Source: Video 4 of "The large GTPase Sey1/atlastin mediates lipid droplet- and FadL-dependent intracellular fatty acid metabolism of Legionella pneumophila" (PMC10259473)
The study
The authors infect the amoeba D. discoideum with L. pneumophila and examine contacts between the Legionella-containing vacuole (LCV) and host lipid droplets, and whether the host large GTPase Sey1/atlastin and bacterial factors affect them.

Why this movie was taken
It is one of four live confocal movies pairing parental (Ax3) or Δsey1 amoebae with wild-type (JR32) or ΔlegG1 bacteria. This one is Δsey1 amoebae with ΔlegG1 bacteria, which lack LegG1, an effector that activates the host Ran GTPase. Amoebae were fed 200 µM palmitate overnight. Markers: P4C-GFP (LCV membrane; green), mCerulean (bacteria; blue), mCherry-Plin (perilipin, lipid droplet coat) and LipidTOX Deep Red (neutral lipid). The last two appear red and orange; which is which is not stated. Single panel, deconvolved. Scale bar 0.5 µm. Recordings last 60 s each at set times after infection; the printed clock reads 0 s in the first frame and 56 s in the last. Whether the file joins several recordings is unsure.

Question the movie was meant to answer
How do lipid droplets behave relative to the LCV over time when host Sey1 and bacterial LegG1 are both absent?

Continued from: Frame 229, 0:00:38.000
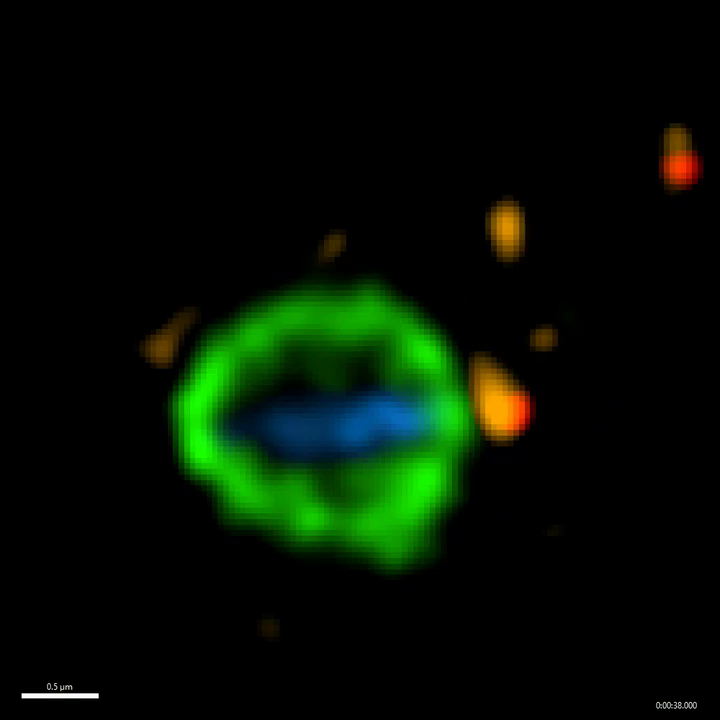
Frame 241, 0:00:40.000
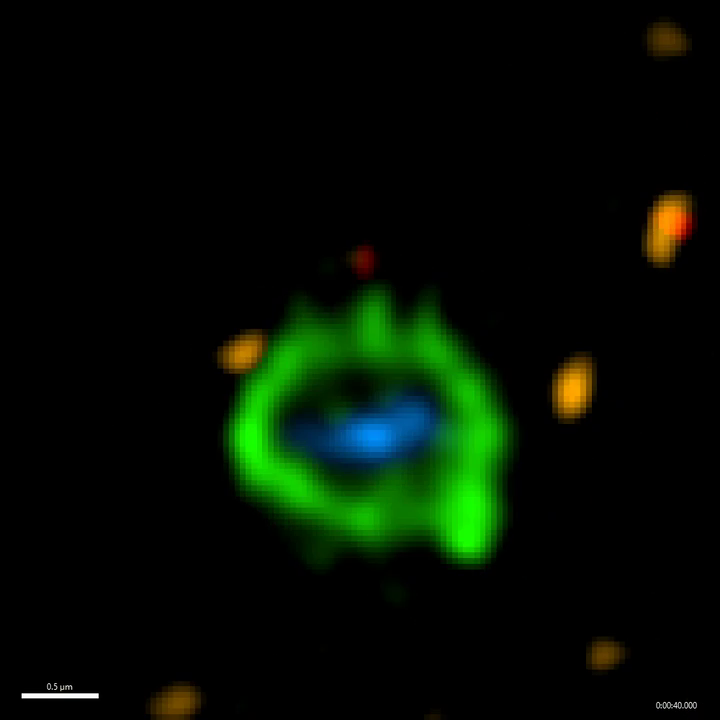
The LCV loses one droplet contact within a second and keeps another. The strong droplet beside the bacterial pole is gone from the coat by 39 s; the nearest droplet signals on that side then lie about 0.35 µm away, in a bent cluster, and a gap of about 0.25 µm remains at 40 s. Reaching the vacuole without Sey1 and LegG1 therefore doesn't ensure retention, although parting and defocus can't be fully separated.

On the opposite flank, a droplet close to the coat at 38 s touches it at 39 and 40 s. It swings roughly 20° around the vacuole one way, then back, much as the bacterium does, which favours local adhesion over chance passage if it is the same droplet. The PtdIns(4)P knob doesn't clearly follow the first swing, so rigid rotation isn't secure.

The knob's return as a bright, broadly joined lobe weakens my suggestion at 37 s that it had merged. Three short PtdIns(4)P-positive spikes at 40 s may be tubules or folds, or sharpened by deconvolution.

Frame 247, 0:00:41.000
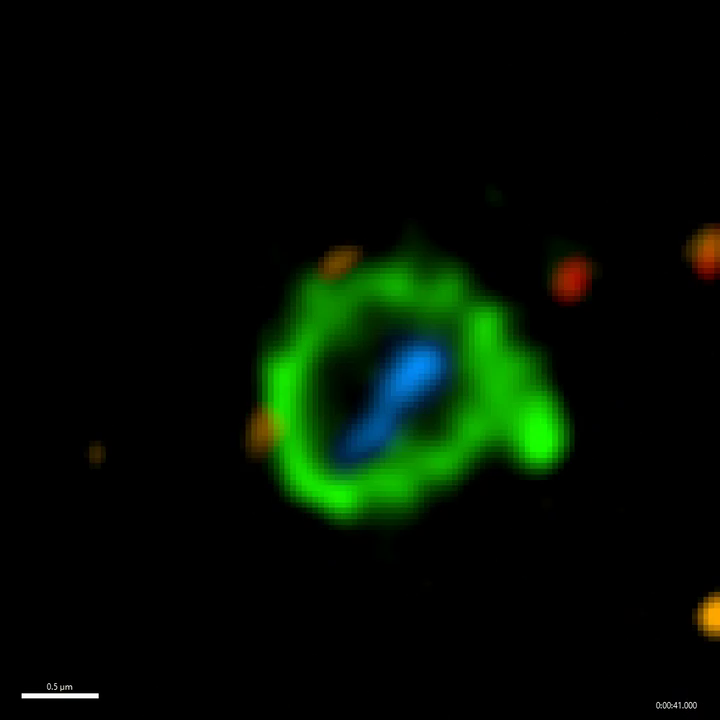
The LCV turns as a unit, and this makes adhesion of its flank droplet plausible without proving it. The vacuole drifts about 0.3 µm while the bacterium swings roughly 35–40° and the PtdIns(4)P knob moves around the coat in the same direction by about 20–25°. That supports an attached compartment carried with the vacuole, where the previous swing left rigid rotation insecure. The knob also projects farther on a broad base, so neither fission nor absorption is shown.

Two weak droplets now abut the coat. One lies where the flank droplet would be if it had followed the turn, though it has travelled somewhat farther around than the bacterium or knob and is dimmer. The other is close to where a faint spot lay just outside the coat at 40 s, so the vacuole may have moved up to it; its changed label balance leaves this uncertain.

The three PtdIns(4)P spikes have largely gone, with one faint trace left, so stable tubules look unlikely.

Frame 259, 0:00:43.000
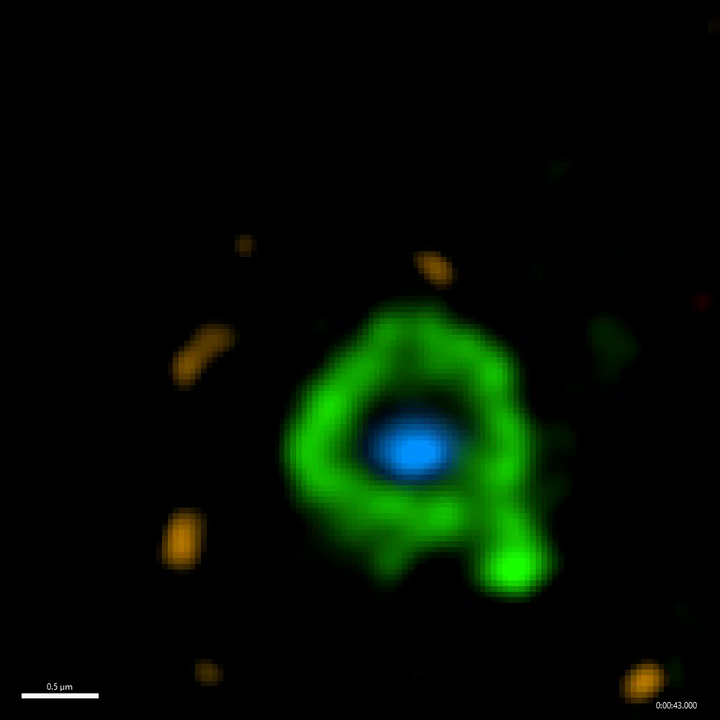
The LCV rocks back the way it came, and both droplet contacts are lost, so droplets can travel around the vacuole without being stuck to it. After its swing at 41 s the PtdIns(4)P knob reverses, returning about 5–8° by 42 s and a further 25–30° by 43 s, while the vacuole itself drifts only about 0.1–0.25 µm per second. Rocking to and fro fits a vacuole jostled by its surroundings better than steady rotation. The droplet that met the coat only at 41 s circles by about 30° in the same direction, yet a gap of roughly 0.1 µm has opened by 42 s and remains at 43 s. Shared local flow or a loose tether would fit, which weakens my use of co-rotation at 40 and 41 s as evidence for adhesion. The likeliest match for the other droplet nearly touches at 42 s but lies about 0.5 µm away a second later.

The bacterium nearly keeps its angle until 42 s, then becomes a compact spot inside a complete ring, fitting a tilt toward end-on. The knob projects farther on a narrower stalk but stays joined, as a bud or an attached compartment would; fission isn't shown.

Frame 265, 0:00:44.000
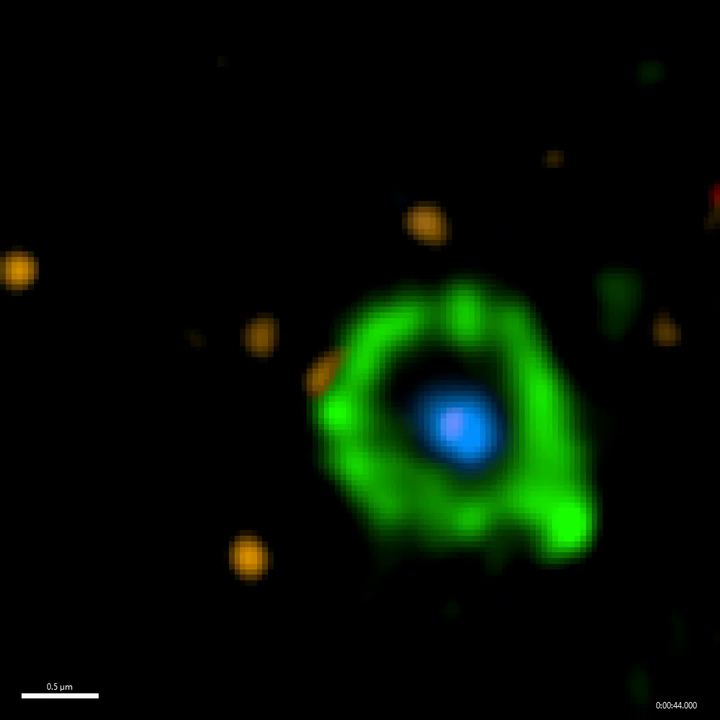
The LCV stops turning and starts drifting again, and a lipid droplet now touches its trailing flank. The vacuole shifts about 0.35 µm, while the PtdIns(4)P knob moves only about 5° around it. The new contact lies on the side the vacuole is moving away from, so the LCV didn't run into this droplet. Either the droplet outpaced it or came into focus. Two likely matches for droplets behind the LCV move 0.4–0.45 µm in roughly its direction, so shared local flow could have carried one there.

The droplet that circled the LCV until 43 s probably separates further, its gap widening from 0.1 to 0.2 µm, which argues against firm tethering.

A faint droplet-label signal overlaps the mCerulean, as at 9 and 17 s. A droplet above or below the bacterium, or channel bleed-through, explains it more safely than lipid uptake. The knob's stalk broadens again, so its narrowing at 43 s wasn't clear progress toward fission.

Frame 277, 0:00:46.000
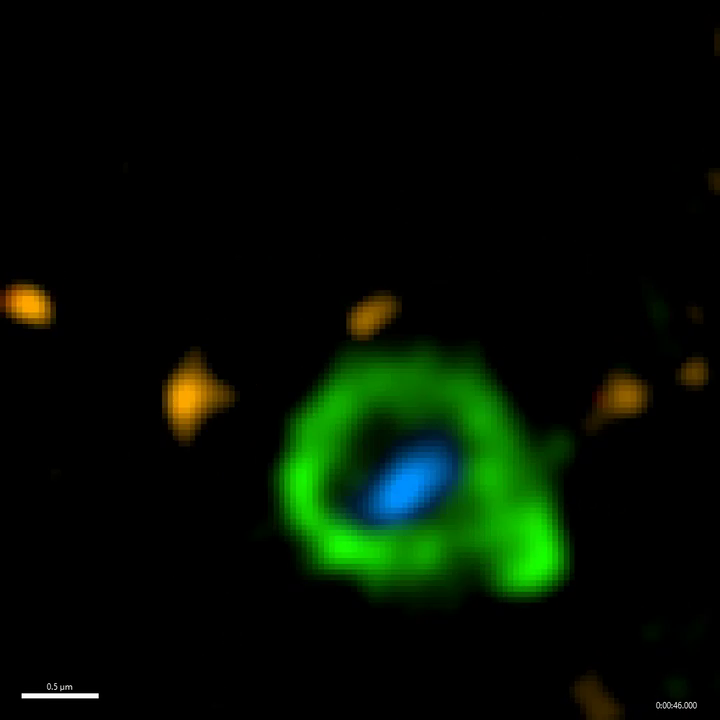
The LCV changes course and loses the droplet contact it had at 44 s. It moves about 0.2 µm by 45 s and 0.3 µm in the next second, partly toward the side where that droplet lay. Yet that flank is clear at 45 s, so this contact too lasted at most a second or two, or left focus. A faint spot within 0.1 µm of another flank at 45 s is also gone by 46 s.

A different droplet, probably the one that circled the LCV earlier, moves about 0.55 µm and nearly closes its gap, from 0.2 to under 0.1 µm. Its return means the separation I noted at 44 s doesn't exclude a loose tether; local flow would also fit.

The bacterium lengthens to about 0.85 µm while the PtdIns(4)P knob stays within 10° of its place, broadly attached. The bacterium may tilt inside the vacuole, or both tilt around an axis near the knob. The droplet-label signal over mCerulean persists at 45 s, then vanishes, giving no support for stable uptake.

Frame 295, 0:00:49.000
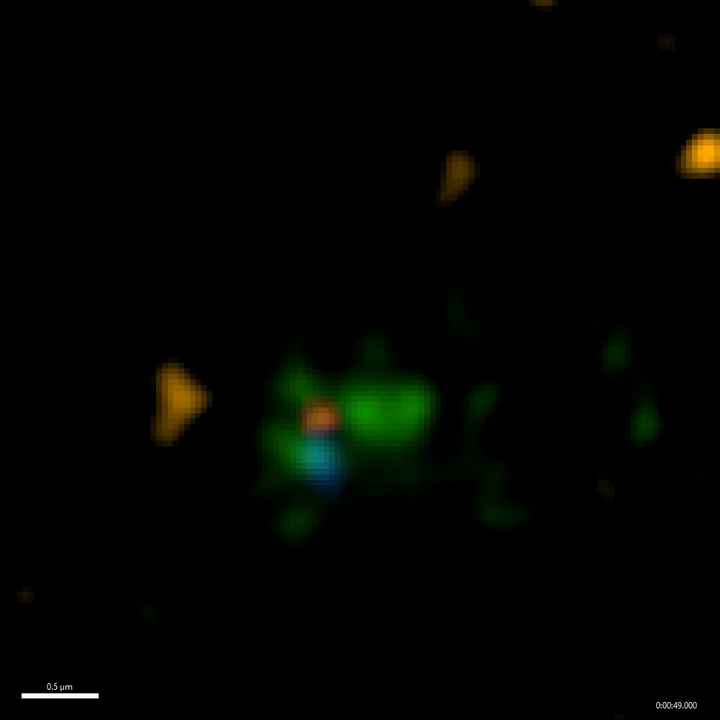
The LCV again drops or tilts out of the imaged plane, and no droplet holds on at its rim. The vacuole moves about 0.25 µm per second until 48 s, then its PtdIns(4)P ring breaks into dim patches and the bacterium shrinks to a small spot by 49 s. Earlier recoveries make a grazing section likelier than membrane loss. The droplet under 0.1 µm away at 46 s is, by its likeliest match, a little over 0.2 µm off at 47 s, having moved about 0.3 µm in a different direction from the vacuole, and can't be matched afterwards. A loose tether therefore gains no support.

A faint droplet-label signal lies between coat and bacterium at 47 s, vanishes at 48 s, then shows strongly beside the bacterium at 49 s as the coat fades. This fits a small droplet on the vacuole's upper or lower face, perhaps a contact that sections through the middle miss; lumenal uptake isn't shown.

The PtdIns(4)P knob nearly separates at 47 s but is joined again at 48 s, so fission remains unsupported; its loss at 49 s coincides with defocus.

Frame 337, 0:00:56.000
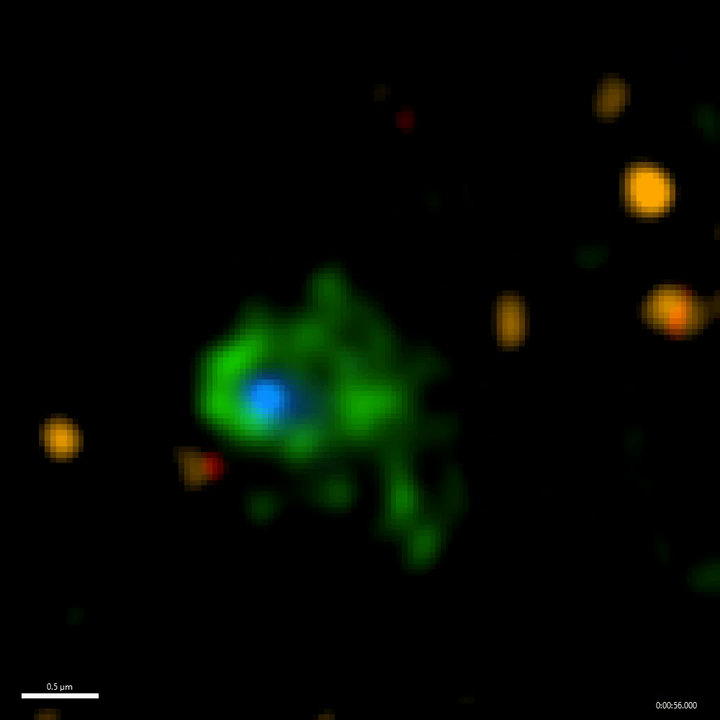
The LCV may hold a droplet on its upper or lower face while it leaves focus. At each second from 49 to 52 s a droplet lies about 0.2–0.35 µm from the bacterium, although it moves roughly 0.4 µm every second and the PtdIns(4)P coat fades almost completely. The bacterium shifts about 0.3 to 0.7 µm per second in much the same directions. That supports the face contact I suspected at 49 s. At 53 s the nearest droplet is about 0.4 µm off, but only a small cap of vacuole is in section, so its wider rim may lie closer. The vacuole is barely in section at 54 s. As the coat begins to return at 55 s, a strong droplet lies about 0.2 µm from it, and at 56 s a weaker one on the same side sits within about 0.1 µm, with none over the bacterium; I can't be sure these are the same droplet.

The coat's return over about 1.4 µm, tight around the bacterium on one side and patchy on the other, again argues against membrane loss. Branched PtdIns(4)P-positive strands now extend about 0.8 µm, perhaps tubules or nearby endomembrane.

Overall, droplets reach this LCV without Sey1 and LegG1, but most visible contacts last only seconds. Assigning that to either loss requires the matched movies and many vacuoles.

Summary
The LCV is a host-derived, PtdIns(4)P-rich compartment around the bacterium, moving among perilipin-coated droplets that store palmitate-derived neutral lipid. It has a nearly complete P4C-GFP ring at 0 s and again around 14–16, 20–23, 27 and 32–48 s, so this membrane identity doesn't require Sey1 or LegG1. That agrees with earlier work placing PtdIns(4)P acquisition before Sey1 acts [PMC6067846]. The patchy or dark phases (7–8, 11–13, 17–18, 28–31 and 49–55 s) probably reflect tilt or defocus, since the coat returns within seconds; at 56 s it is only partly back.

A droplet, probably the same one, stays at one bacterial pole from about 1 to 15 s, with a focus gap at 12–13 s, then is largely missing at 16 s. Later contacts mostly last one to a few seconds, even while the LCV moves slowly at 33–35 s. The vacuole typically moves about 0.3 µm per second, at most 0.8–0.9 µm, but to and fro: over 15 s its net shift is usually only about 0.6 µm. It also rocks, swinging one way at 41 s and back by 43 s, with droplets partly following. Droplets move at a similar pace, so local cytoplasmic jostling probably contributes; motor transport can't be separated from it. The images advance once per second, with vacuole steps of similar size throughout, so nothing suggests joined recordings.

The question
Without Sey1 and LegG1, droplets still reach the LCV, but most visible contacts are short and change often. The likely exception is the polar droplet at 1–15 s, so lasting association seems possible but uncommon here; a droplet on the vacuole's face at 49–52 s may be another. Turnover shows best at 33–35 s, when the LCV moves slowly, and at 41–46 s, when two droplets touch at 41 s, leave by 43 s, and one nearly returns by 46 s.

The matched movies show one vacuole each. A droplet lies at the coat in about 70% of the seconds when this LCV is well sectioned, against about 50% for parental amoebae with either strain and 85% for Δsey1 amoebae with wild-type bacteria. Contact therefore isn't rarer here. Contacts remain at the same place on the rim one second later about 45% of the time here and with parental amoebae plus ΔlegG1 bacteria, against 60% for the parental/wild-type pair and 80% for Δsey1 with wild-type bacteria. In the parental/wild-type movie a large droplet cluster stays beside the vacuole for some 20 s, which never happens here. Droplet density differs between these cells, and chance alone yields repeat contacts, so these figures can't assign shorter contacts to either loss. Counts over many LCVs are needed.

LCVs with ΔlegG1 bacteria were reported to move 3–4 times slower than the roughly 40 nm/s of wild type, sampled every 15 s [PMC3777869]. This vacuole's net movement at that interval is about 40 nm/s, as in the other three movies, so slowing isn't visible; movement of the whole amoeba could hide it. Contacts on the upper and lower faces may also be missed in one thin plane.

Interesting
1. A PtdIns(4)P-positive knob appears on the LCV in most seconds when the vacuole is cut near its middle (0–6, 9–11, 14–16, 20–22, 27 and 32–48 s, flattened at 37–38 s), and it swings both ways with the coat at 40–43 s. One persistent attached compartment is likelier than repeated budding. LCVs in wild-type amoebae capture Golgi-derived PtdIns(4)P-rich vesicles [PMC6299486], so a captured vesicle that has not merged is a good guess; a fold or bud remains possible. Fast volumetric imaging with ER and Golgi markers, then correlative electron tomography, could tell.

2. Droplet signal sometimes overlaps the bacterium or lies inside the coat (9, 17–19, 44–45, 47, 49 s). Droplets may indent the LCV, but one above or below it is likelier; confidence in lumenal entry is low. Z-stacks and electron tomography, with single-label controls for bleed-through, would test this.

3. Droplets differ in label balance, and the two labels often sit side by side (2, 32, 56 s). Perilipin may coat droplets unevenly, or droplets, which typically shift some 0.4 µm per second, may move between channel exposures; confidence is low. Simultaneous two-camera imaging, and fixed cells with bead-corrected alignment, would separate these.

